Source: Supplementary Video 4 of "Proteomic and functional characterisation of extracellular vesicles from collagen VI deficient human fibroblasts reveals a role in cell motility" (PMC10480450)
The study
The authors isolate extracellular vesicles (EVs) released by skin fibroblasts from patients with collagen VI-related muscular dystrophy (COL6-RD) and from controls, compare their proteins, and test what the EVs do to healthy fibroblasts.

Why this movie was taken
It is one condition of a wound (migration) assay. Healthy control human fibroblasts were treated for 24 h with EVs from a COL6-RD patient with an intermediate phenotype (COL6A1 p.Gly293Arg); a silicone insert was then removed, leaving a 500 µm cell-free gap. Companion movies show untreated cells, control EVs and EVs from a mild patient. Cells are labelled with Cell Tracker Deep Red (red); the EVs are not imaged. The view is a tilted 3D rendering of 20 confocal sections (4.5 µm steps), one stack every 10 min for 17 h. White spheres are software spots marking tracked cells; thin lines are their tracks. The yellow-to-white colour bar is not explained. The scale bar is too small to read surely.

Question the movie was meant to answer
How do healthy fibroblasts next to a gap move, in speed and direction, after treatment with these patient EVs?

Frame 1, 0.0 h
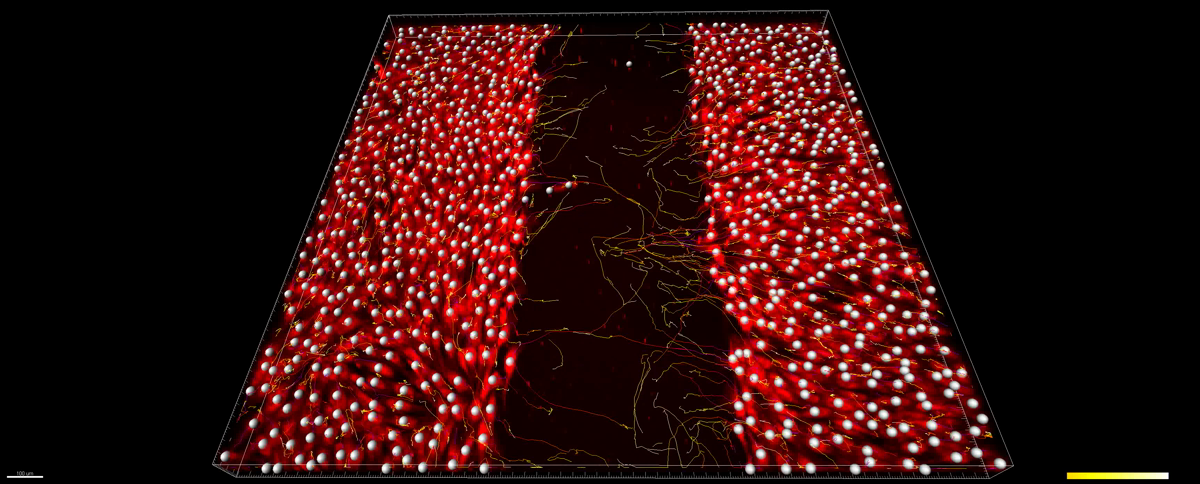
Two confluent sheets of healthy dermal fibroblasts face each other across a strip that the silicone insert kept empty, and closure has barely begun. Cell Tracker fills the cell bodies, which are packed and spindle-shaped. Along one margin they lie mostly parallel to the border, probably because they aligned against the insert wall, whereas many in the opposite sheet point obliquely toward the gap. Only a few tracked cells sit in the open strip, perhaps left behind or early leavers; one isolated spot at the far end has no cell body beneath it and probably marks debris. The lines already crossing the strip must be whole-movie tracks drawn in advance, so they are not evidence of past migration.

In other work, crowded fibroblasts restrain one another through contact inhibition of locomotion. A free edge lets a cell extend an actin-driven lamellipodium, grip matrix through integrins and pull its body forward with myosin. Fibroblasts adhere weakly to one another, so they tend to invade as individuals or loose streams. Lifting an insert also tears few cells, so open space should be a stronger cue than injury.

These cells make normal collagen VI; what differs is 24 h of exposure to patient EVs, whose cargo might alter adhesion, matrix or motility signalling. The movie tests speed and direction, but attributing any effect to the EVs requires the companion movies.

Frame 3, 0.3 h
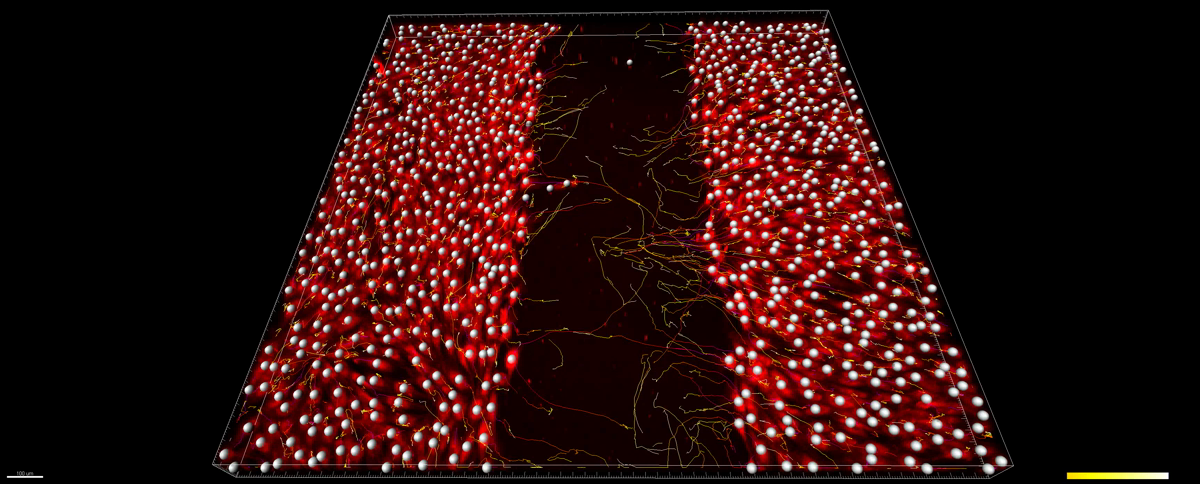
The fibroblasts have not yet begun to close the gap in any measurable way. Both margins hold their positions, and cells within the sheets shift by less than a body length, with no shared drift toward the opening. The edge cells keep their original alignment, and the two or three tracked cells just off one margin have barely moved.

This fits the timescale. Migrating fibroblasts in other work typically cover some tens of micrometres per hour, so 20 minutes allows only a fraction of a cell length. Edge cells are probably still polarising: building Rac-driven protrusions and new adhesions before the body follows. Thin lamellipodia could escape a dye that mainly shows thick cell bodies. The slight dimming is more likely bleaching or rendering than a change in the cells.

The lines across the strip stay the same while the cells stay put, which supports reading them as future paths. So brief a lag says nothing yet about the EVs.

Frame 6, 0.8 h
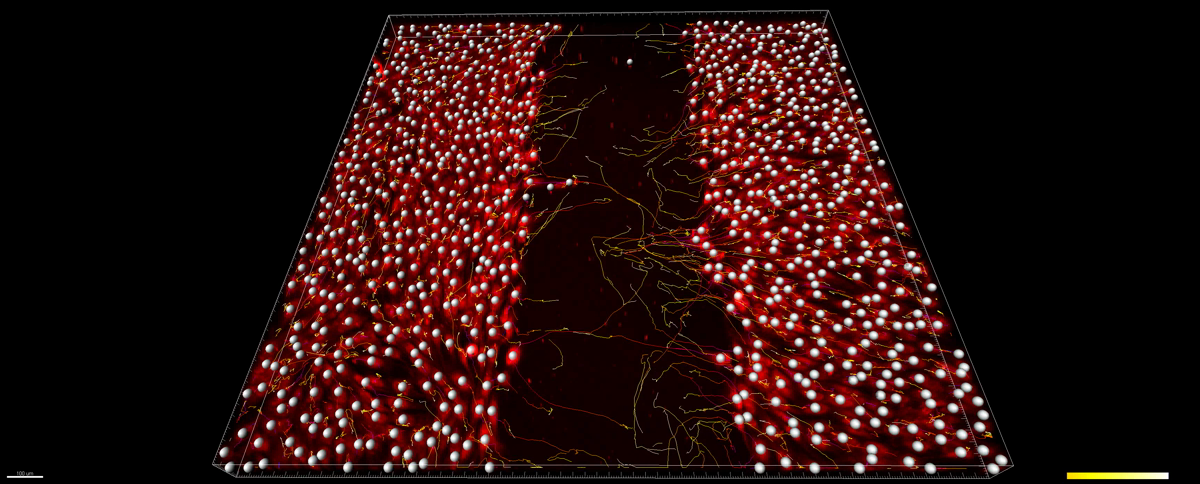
A few edge fibroblasts have now begun to leave their sheet, so closure starts with individual leaders rather than a whole margin moving. Along the margin whose cells point obliquely toward the gap, two cells at separate sites advance steadily into the open strip, along paths already drawn ahead of them. Taking the gap as 500 µm, each covers very roughly 20 to 25 µm in half an hour. Their edge neighbours move much less, and cells a few rows back show no shared drift.

The opposite margin, where cells lie parallel to the border, stays put. Cells already aimed at the space probably need only extend a protrusion and pull forward, whereas parallel cells must first turn their polarity axis; local density or attachment could also explain the difference. Both sheets received the same EVs, so this asymmetry probably reflects starting architecture rather than EV treatment.

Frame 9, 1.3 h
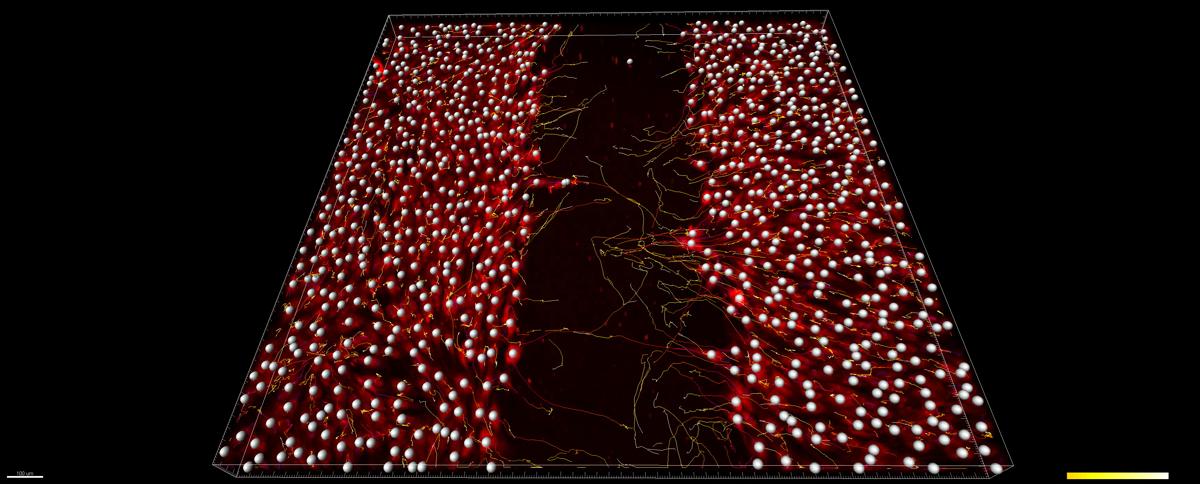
The obliquely aligned sheet is now sending out a small group as well as single fibroblasts. At the more central of the two leading sites, about three edge cells draw together at the tip while moving into the gap, and a trailing cell closes up on those ahead, although one spot is lost as they crowd. The tip gains only about 10 to 15 µm in half an hour, whereas the separate lone leader covers roughly 20 µm at a steady pace.

Leaders may be clearing a low-resistance route, laying down matrix or pulling on neighbours, so followers enter the same corridor. A shared local adhesive or topographic cue could do the same. Cell Tracker brightens at this tip, probably because bodies overlap or thicken.

Most other edge cells barely advance, and the parallel-aligned margin holds with one exception. A cell at its border slides out about 20 µm along a body that already protrudes into the gap, while the tip of that body makes no net headway. An elongated cell lying in the gap may thus guide a neighbour before it migrates itself.

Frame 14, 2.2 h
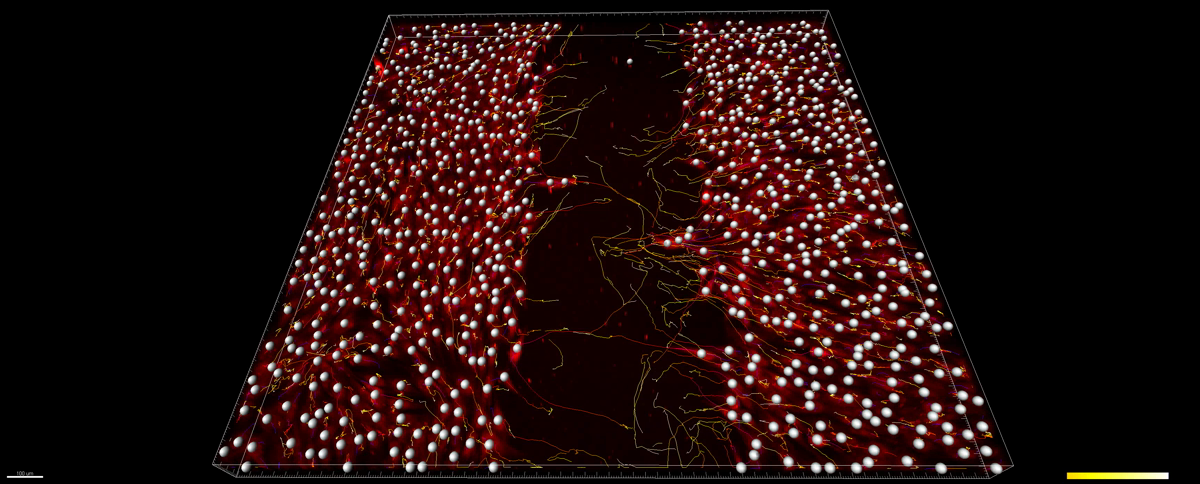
The central group has changed from a crowded cluster into a migrating stream. Its front cells sat almost side by side and barely moved at first, then from about 1.7 h strung out one behind another, and the tip advanced very roughly 50 µm in half an hour. This fits a cell at the tip resolving the crowding: once its neighbours no longer compete for the same space, its protrusion can persist, while followers enter the path it has opened. Stronger adhesion or a burst of contraction could also produce the surge. Followers staying close does not show that they are pulled or firmly joined.

The lone leader keeps going but covers only about 25 µm over the whole interval, so being separate does not by itself make a cell faster.

The opposite margin still largely holds. The exception is the follower that left it earlier, which runs a further 40 µm or so along the protruding body and is now well clear of the sheet. The tip ahead of it does not advance. The asymmetry between sheets persists, which still fits starting architecture better than the shared EV treatment.

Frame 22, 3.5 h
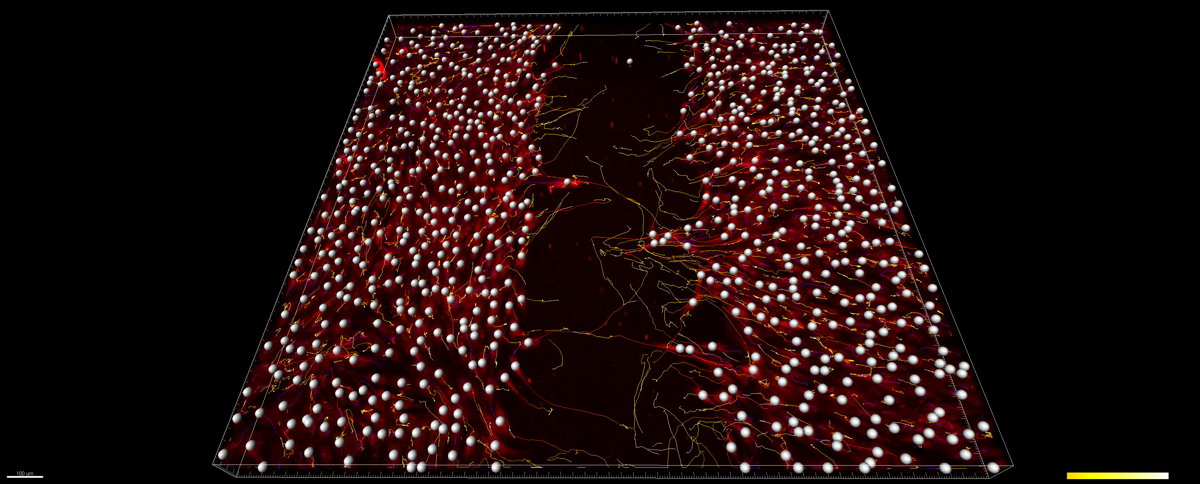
Cell division is now placing new fibroblasts at the free edge of the parallel sheet, while the obliquely aligned sheet keeps advancing by recruiting more edge cells. At the parallel margin one cell rounds up from about 2.3 h, with Cell Tracker concentrated in a compact ball, and splits at about 2.8 h. The daughters move apart: by 3.5 h one has stepped about 30 µm into the gap and the other lies along the border. Rounding removes the mother's attachment to her aligned neighbours, so the daughters may respread with a polarity set by open space. Another edge cell, near the protruding body, is rounded at 3.5 h.

Along that body the follower covers another 50 µm or so and reaches the tip, where the spots merge. The sheet therefore already had one migrating cell without a division being seen.

In the oblique sheet, the central surge fades: the tip gains very roughly 40 µm over the interval and almost stalls in the last 20 minutes. The lone leader keeps a steadier pace, perhaps 50 µm, behind a long forward process, and a second cell trails it, although the extra spot beside the leader may be a split detection. An edge cell between these sites creeps outward. Cells lining the empty pocket there barely move, which suggests local traction at the tips rather than pushing from behind.

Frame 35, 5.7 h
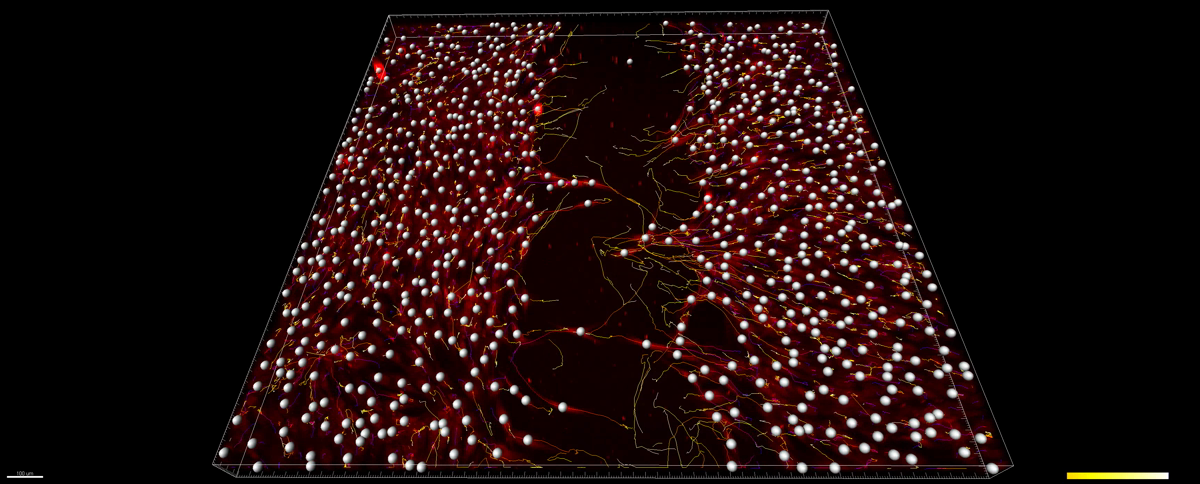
The parallel-aligned sheet has now joined closure, and most of its leading cells are daughters of edge cells that have just divided. The two sisters born at the margin at about 2.8 h take separate routes. One crosses about 120 µm of the strip, fastest before 4.7 h and slower after; the other runs out obliquely by very roughly 150 µm behind a long forward process, with followers in its wake. The rounded cell near the protruding body divides at about 3.7 h, and one of its daughters becomes the fastest cell, covering about 150 µm and nearly 90 µm per hour, while its sister stays by the border.

Division may release an edge cell from its aligned neighbours and let it repolarise toward free space. It is not required: the cells around the old protruding body advance too, their tip gaining about 70 µm. A gradual repolarisation of the whole edge, or slow loss of contact restraint, could also contribute. Farther along this margin, another edge cell has rounded up by the end.

In the opposite sheet, the central tip and the former lone leader resume steadier progress, perhaps 75 to 85 µm each. An edge cell creeps along the empty pocket until it meets the leader's stream, nearly enclosing the pocket instead of filling it, as if the cell follows its neighbours' border.

Opposing leaders now approach each other, but their bodies have not met.

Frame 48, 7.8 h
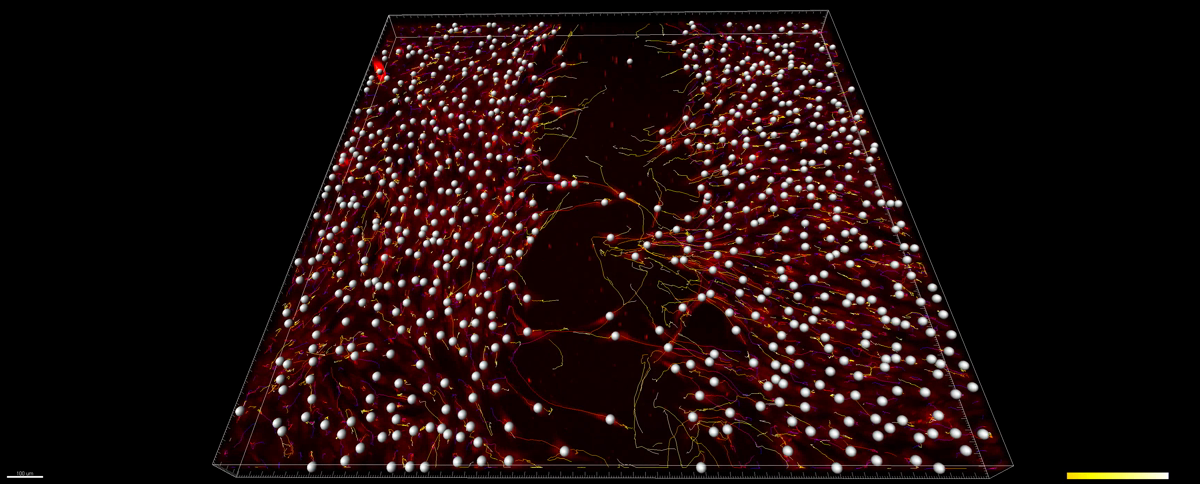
Opposing leaders have now met, and the encounter redirects one of them. The former lone leader and the parallel sheet's lower edge cell close on each other until their bodies overlap from about 7.2 h. The parallel-sheet cell then veers sideways into open space, while the leader passes beside it and slows. This resembles contact inhibition of locomotion, in which contact suppresses protrusion and repolarises a fibroblast, but only one cell clearly turns, so sliding past along a shared track also fits.

The central stream changes leaders: its old tip stalls, then slips back perhaps 30 µm, while a neighbour overtakes it by advancing very roughly 90 µm. Leadership therefore looks like a temporary state rather than a fixed cell type. Another cell turns out of this stream toward the parallel sheet's old protruding body, whose tip keeps advancing, by nearly 100 µm.

The lowest parallel-sheet cells keep crossing, though the front one slows after 7.2 h. Farther along that sheet, the rounded edge cell appears to divide at about 6.0 h, and one product moves about 60 µm into the gap, so division again precedes a new leader there. The pocket stays open, and much of the far strip remains empty.

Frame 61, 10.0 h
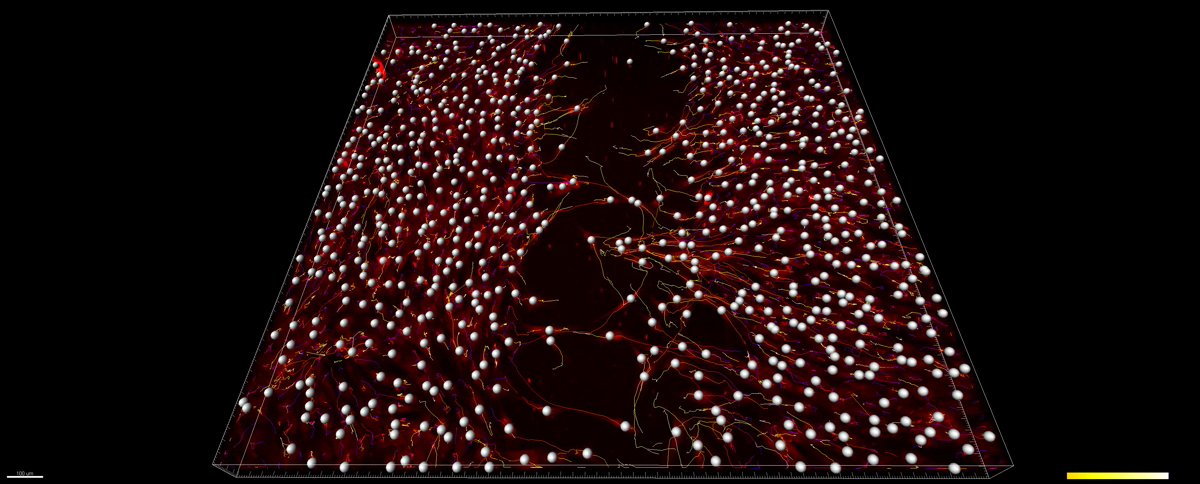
Contact between the sheets is now stopping some cells and redirecting others, while leaders extend new fronts elsewhere. The former lone leader has almost stopped, yet the parallel-sheet cell it met keeps moving away, perhaps 70 µm deeper into free space. That weakens sliding past and favours contact inhibition, although a stalled leader could also be held by adhesion. New parallel-sheet cells enter the same corridor from the other side, and two cells behind the leader crowd together and start to turn aside, as if the blocked path deflects them.

The central stream's new tip gains roughly 50 µm, mostly before 9.3 h, then stalls while followers bunch behind it. Its side branch and the tip of the old protruding body converge until they nearly touch, making a second crossing point.

The far strip now receives leaders from both margins, some advancing 50 to 70 µm. Those of the oblique sheet continue an advance that had already carried their front about 100 µm by 7.8 h, whereas those of the parallel sheet are more recent, one of them a likely daughter of the edge cell that divided there. The two sheets thus keep their difference in timing even here. The pocket stays open.

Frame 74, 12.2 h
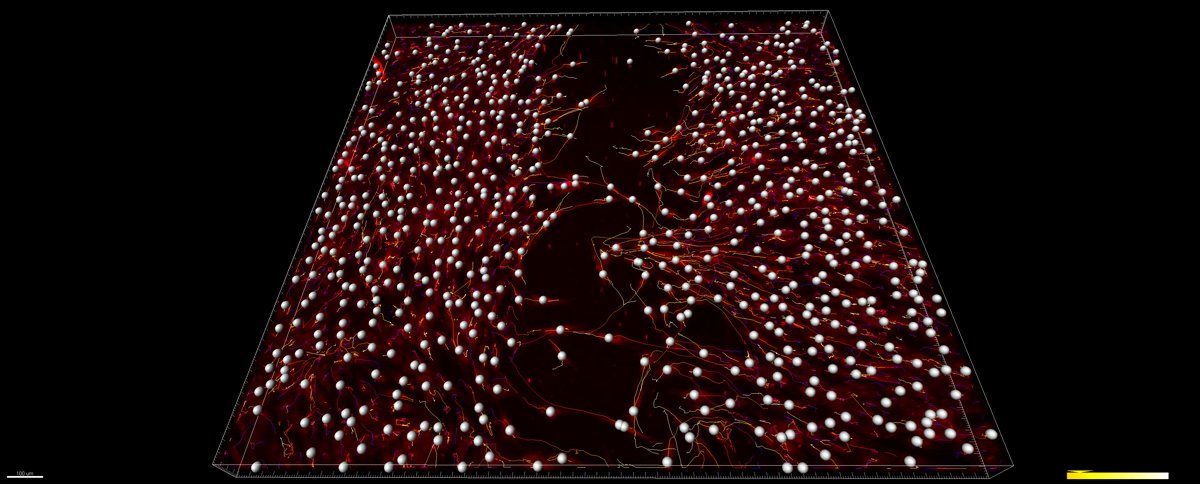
The leading fibroblasts are now turning along the gap rather than across it, so they keep migrating while direct closure slows. The central stream's tip holds until about 11 h, then swings sideways and travels very roughly 100 µm into open space, while followers take over its place. The old leadership thus changes again, without obvious contact at the tip to explain the turn.

Near the stalled former lone leader, one of the crowded cells turns and runs steadily along the strip, perhaps 90 µm, toward the lowest parallel-sheet front cell. The parallel-sheet cell deflected earlier heads the other way, nearing the central stream's flank. Two parallel-sheet cells travelling together separate: one continues along the corridor, the other veers into free space. Contact inhibition, which lets a blocked fibroblast repolarise toward open space, could explain these choices, though shared matrix tracks could too.

The second crossing now forms a near-continuous bridge, but the pocket and much of the far strip stay open.

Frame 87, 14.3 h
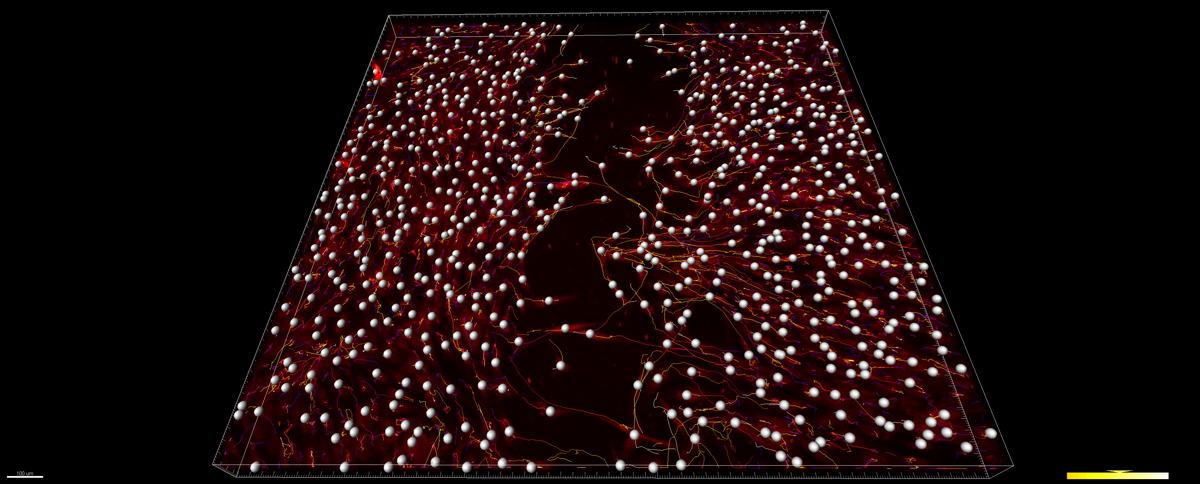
The fibroblasts are now following one another along the gap, while renewed contacts stall or redirect them, so the strip fills largely by lateral branches rather than by closing straight across. The cell that ran along the strip reaches the lowest parallel-sheet front cell at about 12.8 h, where the spots merge, and little moves there after 13.3 h. A second cell then takes its route, covering very roughly 80 µm. The central stream's turned tip also continues sideways by about 70 µm; a second spot appears abruptly behind it, probably a split detection rather than a follower. Adhesive or matrix tracks left by the first cell could guide the pair, though a shared free border would too.

In the first corridor the former lone leader, almost still for hours, moves again, about 45 µm toward a parallel-sheet cell that hardly moves. Its earlier stall was therefore reversible, as contact restraint would allow once the first partner had left, and not a permanent attachment. Cell Tracker brightens between the two cells, probably through overlap.

At the second crossing, one cell leaves for the far strip, covering very roughly 80 µm before stalling from about 13.8 h, while another shifts back toward the central stream. The bridge was therefore temporary, as expected if fibroblasts touch without firm junctions.

The pocket and much of the far strip remain open.

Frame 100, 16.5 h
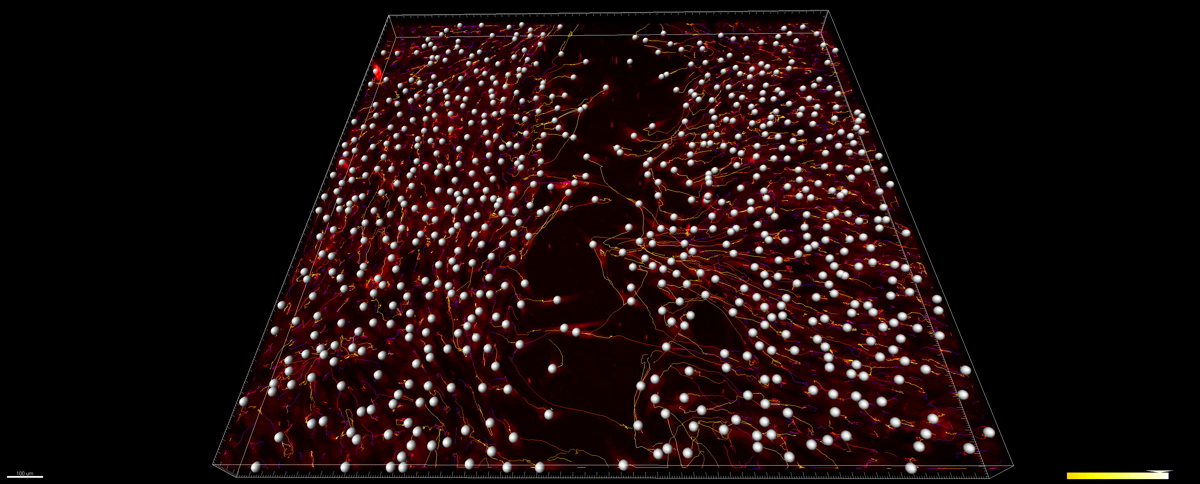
The fibroblasts are ending the recording with the gap bridged in places but not closed, because many cells that touch stall and progress shifts to those with free space. In the first corridor, the former lone leader creeps perhaps 30 µm closer to the parallel-sheet cell, which stays put, and neither passes; Cell Tracker stays bright between them. The central stream's tip creeps out by perhaps 20 µm. Its sideways branch advances about 25 µm, then meets a cell coming from the pocket border at about 15 h and makes little headway afterwards, so another contact forms, this time between cells of the same sheet. Mutual suppression of protrusion could hold these cells, though firm adhesion would look similar.

Near the lowest contact, the second cell on the along-gap route continues for perhaps 90 µm without slowing overall, and another moves up behind it. Repeated use supports a guiding track or border, without telling which.

In the far strip, leaders from both margins gain very roughly 30 to 60 µm, narrowing it. The pocket persists, bordered by cells rather than filled.

Migration therefore remains possible after EV exposure, but only the companion movies can show whether its speed or direction changed.

